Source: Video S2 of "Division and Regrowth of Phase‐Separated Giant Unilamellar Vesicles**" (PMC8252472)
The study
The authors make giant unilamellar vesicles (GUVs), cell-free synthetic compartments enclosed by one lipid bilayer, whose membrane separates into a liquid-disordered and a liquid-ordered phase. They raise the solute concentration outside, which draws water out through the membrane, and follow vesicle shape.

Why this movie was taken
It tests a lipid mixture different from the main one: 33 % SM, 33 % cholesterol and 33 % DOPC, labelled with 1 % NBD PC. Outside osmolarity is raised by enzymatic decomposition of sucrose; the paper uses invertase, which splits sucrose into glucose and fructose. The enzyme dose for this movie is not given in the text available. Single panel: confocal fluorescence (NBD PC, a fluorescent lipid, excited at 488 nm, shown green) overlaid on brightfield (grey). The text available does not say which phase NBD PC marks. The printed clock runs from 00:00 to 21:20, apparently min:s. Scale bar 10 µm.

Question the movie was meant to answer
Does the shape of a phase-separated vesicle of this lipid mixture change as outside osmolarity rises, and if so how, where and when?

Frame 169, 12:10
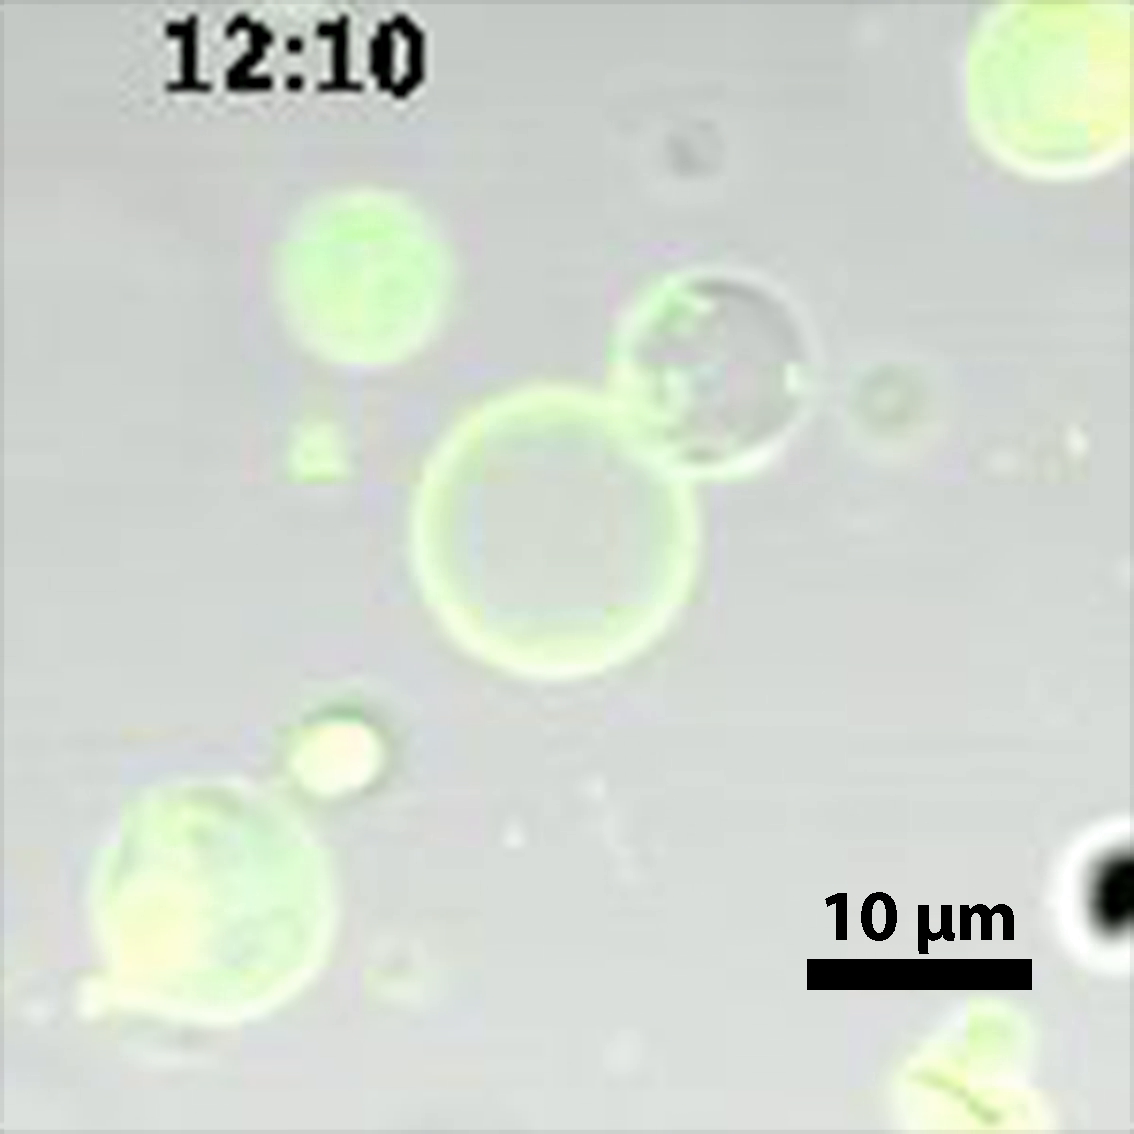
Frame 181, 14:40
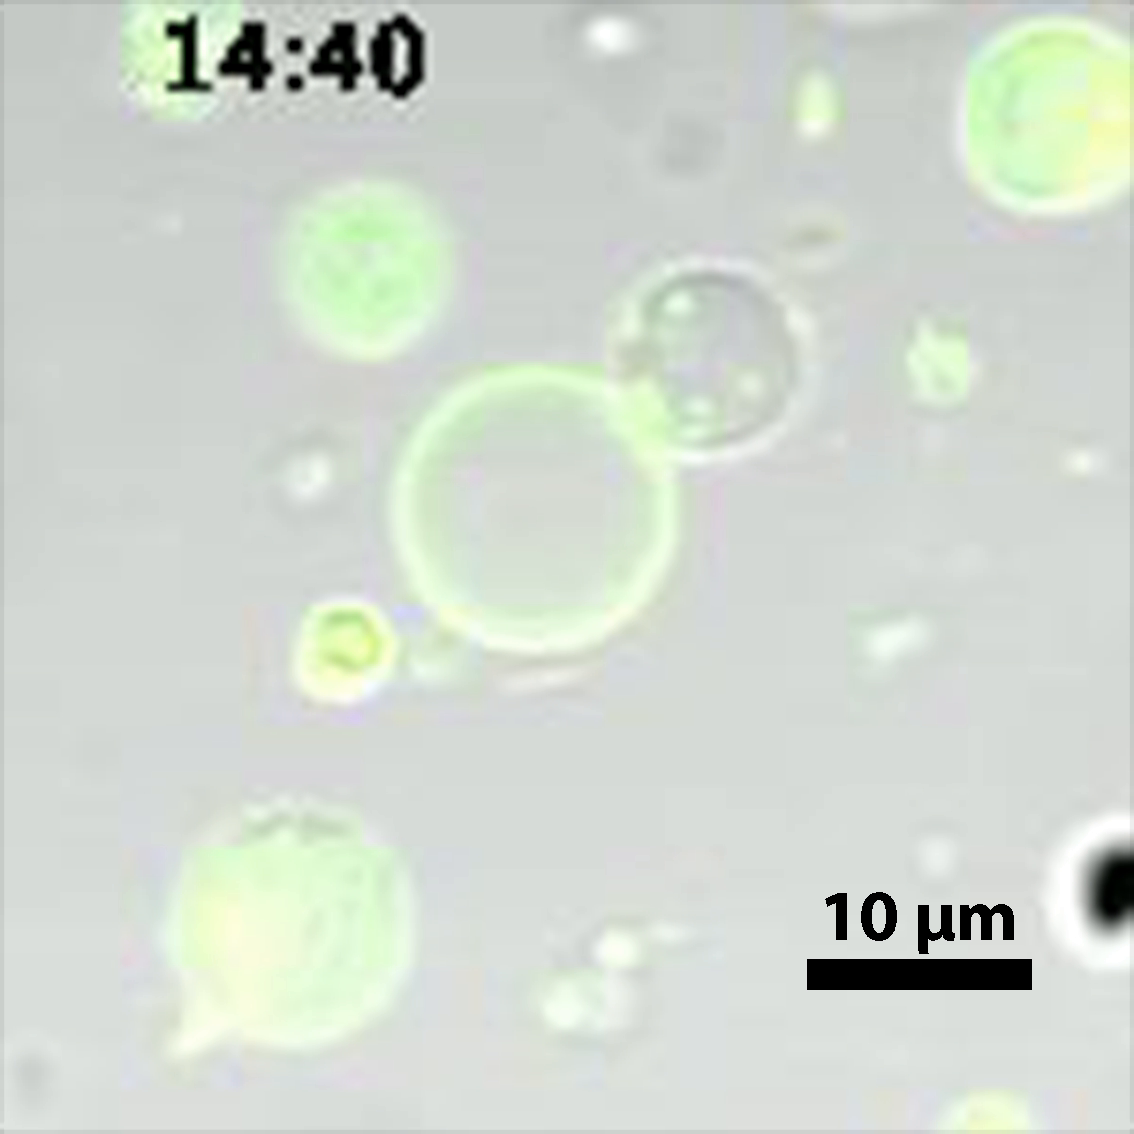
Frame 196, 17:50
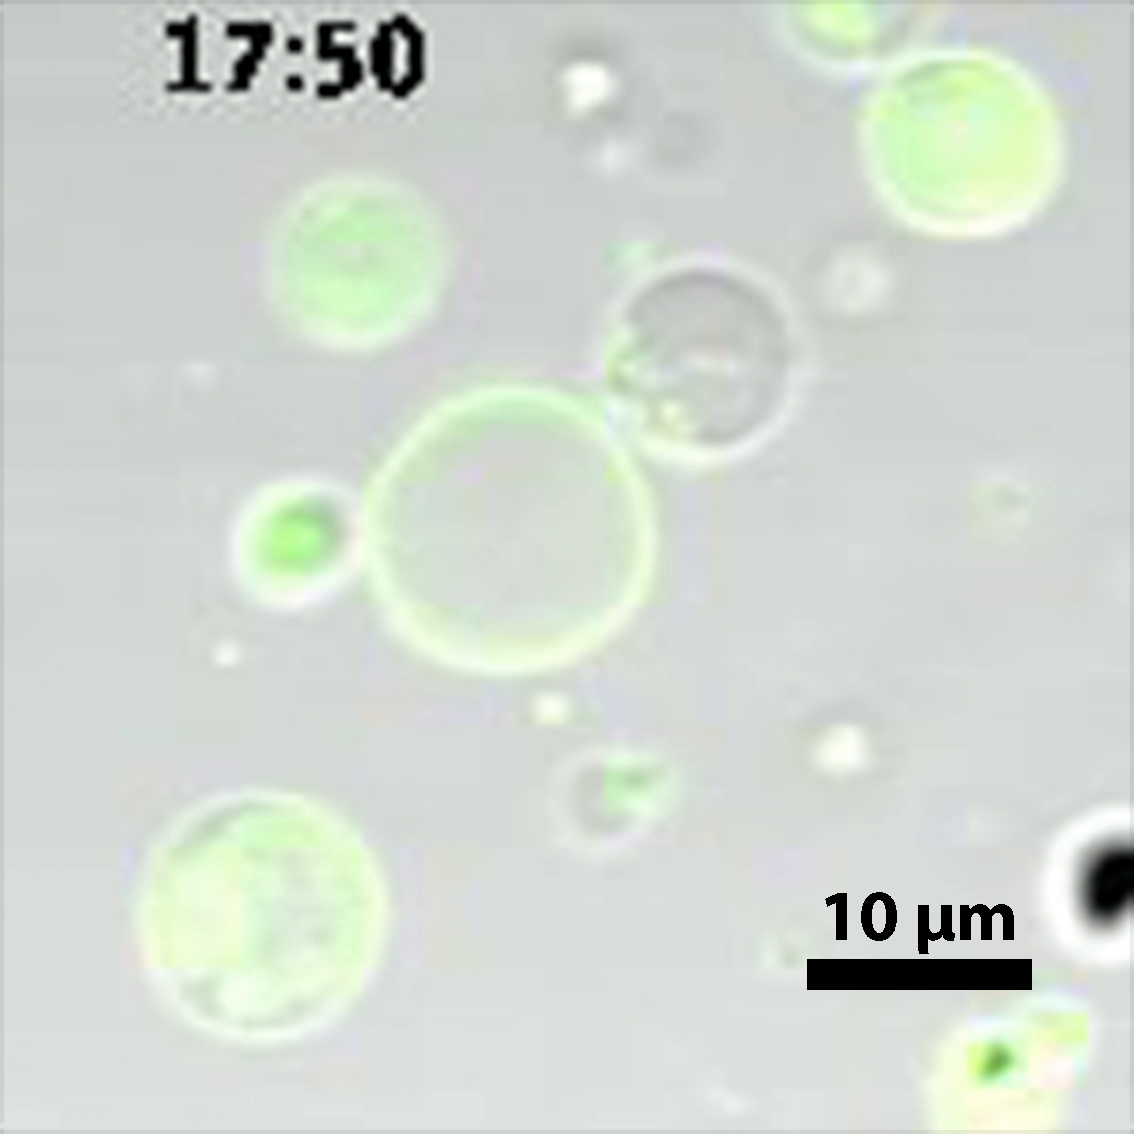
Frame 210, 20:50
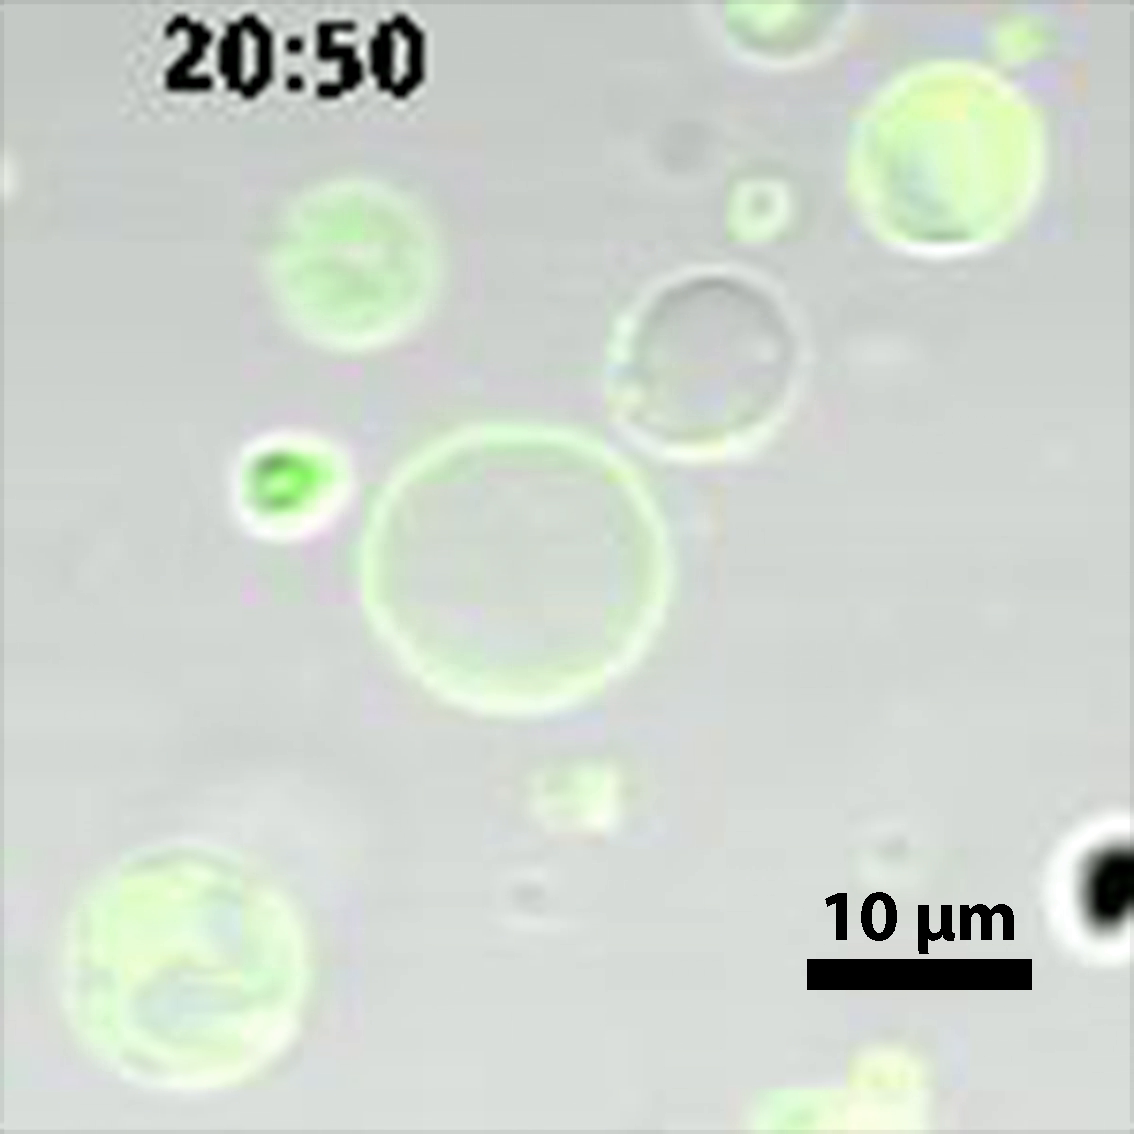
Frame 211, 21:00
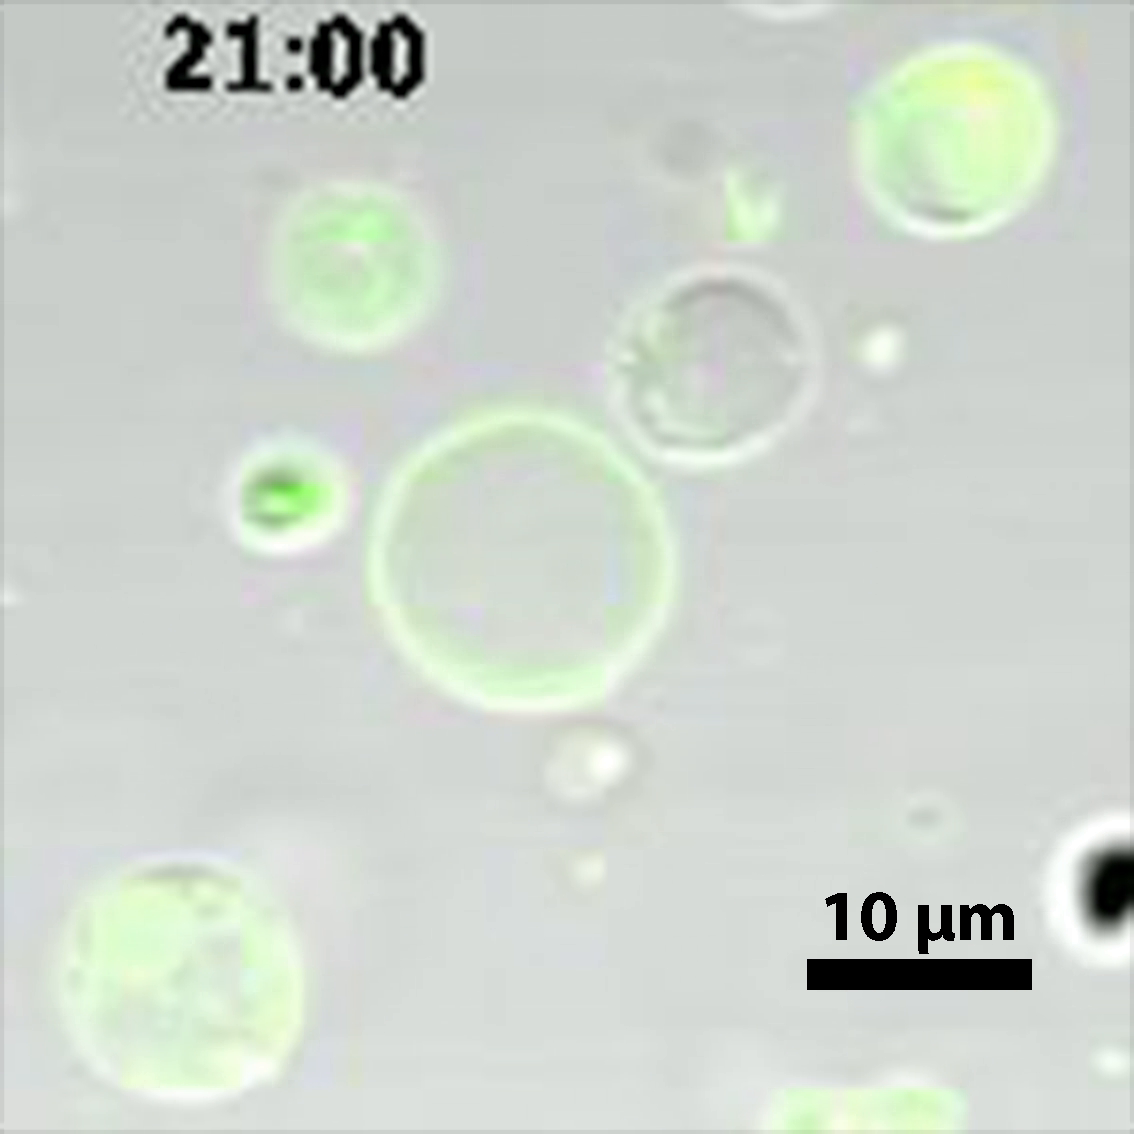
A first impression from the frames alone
The bud becomes immobile from about 12:10, and the body wanders around it before separating. Seen in the contact sheets: the bud drifts and refocuses until about 11:30. From 12:10 to 21:00 its centre then stays at nearly the same place, within roughly half a micrometre, as do the dim neighbouring vesicle and the dark object. Over the same period the body shifts by one to a few micrometres, swings around the bud, and finally moves off. Registration of the movie on the bud is unlikely to be the cause, because two unconnected objects are also stationary. Inference: the bud has settled and stuck to the chamber surface, or is jammed against something, while the body stays free. The separation could then be partly mechanical, with drag, thermal motion or weak flow pulling a mobile body off an anchored bud, rather than line tension alone cutting the neck. The earlier notes attribute fission to line tension and do not discuss anchoring. It would also mean that later changes in the bud's spots are less easily explained by drift of the whole pair.

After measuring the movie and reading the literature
One half stays parked while its partner pivots
In the one dividing artificial vesicle filmed here, one half comes to rest, probably on the chamber floor, about nine minutes before the two halves part, while the other half swings around it; the resting is measured, but whether it helps the halves part was not tested.

As water leaves a phase-separated vesicle, its two halves become two touching spheres and then part. The question is whether one half becomes fixed, and whether that helps them part. The evidence is one pair in one movie. No image of the chamber floor and no surface comparison exists, so anchoring is inferred and its effect on division is untested.

The stillness is measured. Of six tracked objects three hold still (the bud, a dim neighbour and a dark object) and three move. Relative to the dark object, the bud's mean squared displacement stays at 0.04-0.09 µm² from 1 to 12 frames, near fitting noise. The body's reaches 2.8 and two other vesicles' 13-14 µm², so the method detects motion. Bulk Brownian motion of a sphere this size would give about 2 µm² in 10 s. The body swings like a hinge in frames 174-195.

Cropping on the vesicle could fake a still bud in absolute position, but not relative to two other still objects. The reported onset at 12:10 is a refocus; the bud slowed earlier, from about 10:40. After the view change at frame 212 the bud had shifted 0.8 µm against the dim neighbour and the body 3.2 µm, so the hold may be weak.

Sticking to the floor is the best explanation. Deflated vesicles should sink (inference), and the authors mention imperfect BSA coating in a related experiment. Jamming remains possible.

Whether anchoring helped the halves part cannot be told. Against it, the body's fastest step implies a drag near 0.015 pN (my estimate), while closed necks needed about 20 pN, and flow-assisted fission elsewhere involved a few pN. Line tension for this lipid family also falls short of 20 pN, so the numbers do not prove the authors' mechanism either. For it, the final move was fast for this body: 1.95 µm over frames 204-210, matched by 3 % of earlier windows, though 0.99 µm over 205-211 was ordinary. Release from a hinge would look the same. A gap at frame 196 opened and closed again, and the neck cannot be resolved.

The paper does not describe the parked bud. It lists surface contact among causes of failed division, notes that shaking parts adhering daughters, and shows other vesicles diffusing apart. What remains new is small: this pair parted with one half held. No other movie can test it. Z-stacks on passivated and sticky glass would.

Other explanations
Registration artefact (5 %): the legend says the video was cropped by TrackMate on the GUV, but relative positions are independent of cropping and two other objects are still with the bud.
Focus artefact: explains the apparent 12:10 onset, not the rest; slowing began before.
Jamming or entanglement with unseen material (12 %): not excluded without z; nothing in focus presses on the bud's free side.
Sedimented but not stuck (8 %): the bud's one-frame MSD is about 50 times below bulk Brownian and flat; wall drag alone is unlikely to do this (inference). The 0.8 µm bud shift relative to the dim vesicle at frame 212 leaves room for weak or intermittent sticking.
Fission first, then loose contact, then drift apart: compatible; the brief gap at frame 196 and re-closing fits this or a stretched tether, and the images cannot decide.
Flow: body and lower-left vesicle steps barely correlate (0.23, 0.09), so no shared flow is seen; a weak local flow is not excluded.

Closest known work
Nearest: PMC8252472 (source, opened): same movie; treats surface contact as a hindrance and shaking as a way to part adhering daughters. Left as new: in 1 pair, one half holds still for about nine minutes while the other pivots, and they still part.
PMC10784401 (opened in passages): theory of two-domain two-sphere vesicles and neck fission with force values; no substrate in the passages read.
PMC6906453 (opened in passages): GUV fission in imposed flow through a phase transition, median shear force 3.3 pN with and 1.8 pN without fission; a real mechanical contribution, far larger forces, different lipids.
PMC10214452 (opened in passages): osmotic budding and fission with DNA line-actants; no anchoring in the passages read.
PMC6137044 (opened in passages): phase-separated GUVs immobilised on treated glass; GUV movement not quantified, no GUV division.
PMC12550850, PMC8706551, PMC3565373 (abstracts only): vesicle adhesion with deflation, budding or phase behaviour.

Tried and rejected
Withdrawn from my first report: that the body moved off no farther than it had been wandering. The direct comparison put two of three windows in the top 3-7 %. The first fits at frame 212 failed; refitted with new starting points. Common flow: step correlations 0.09-0.24. Repeated frames: 66-111 and 213-261 are stills, 113-211 all differ. Fitted body radius rises from about 6.5 to 6.8 µm and bud radius falls from about frame 196; a change in height or focus could cause this and would also affect gap values by a few tenths of a micrometre.

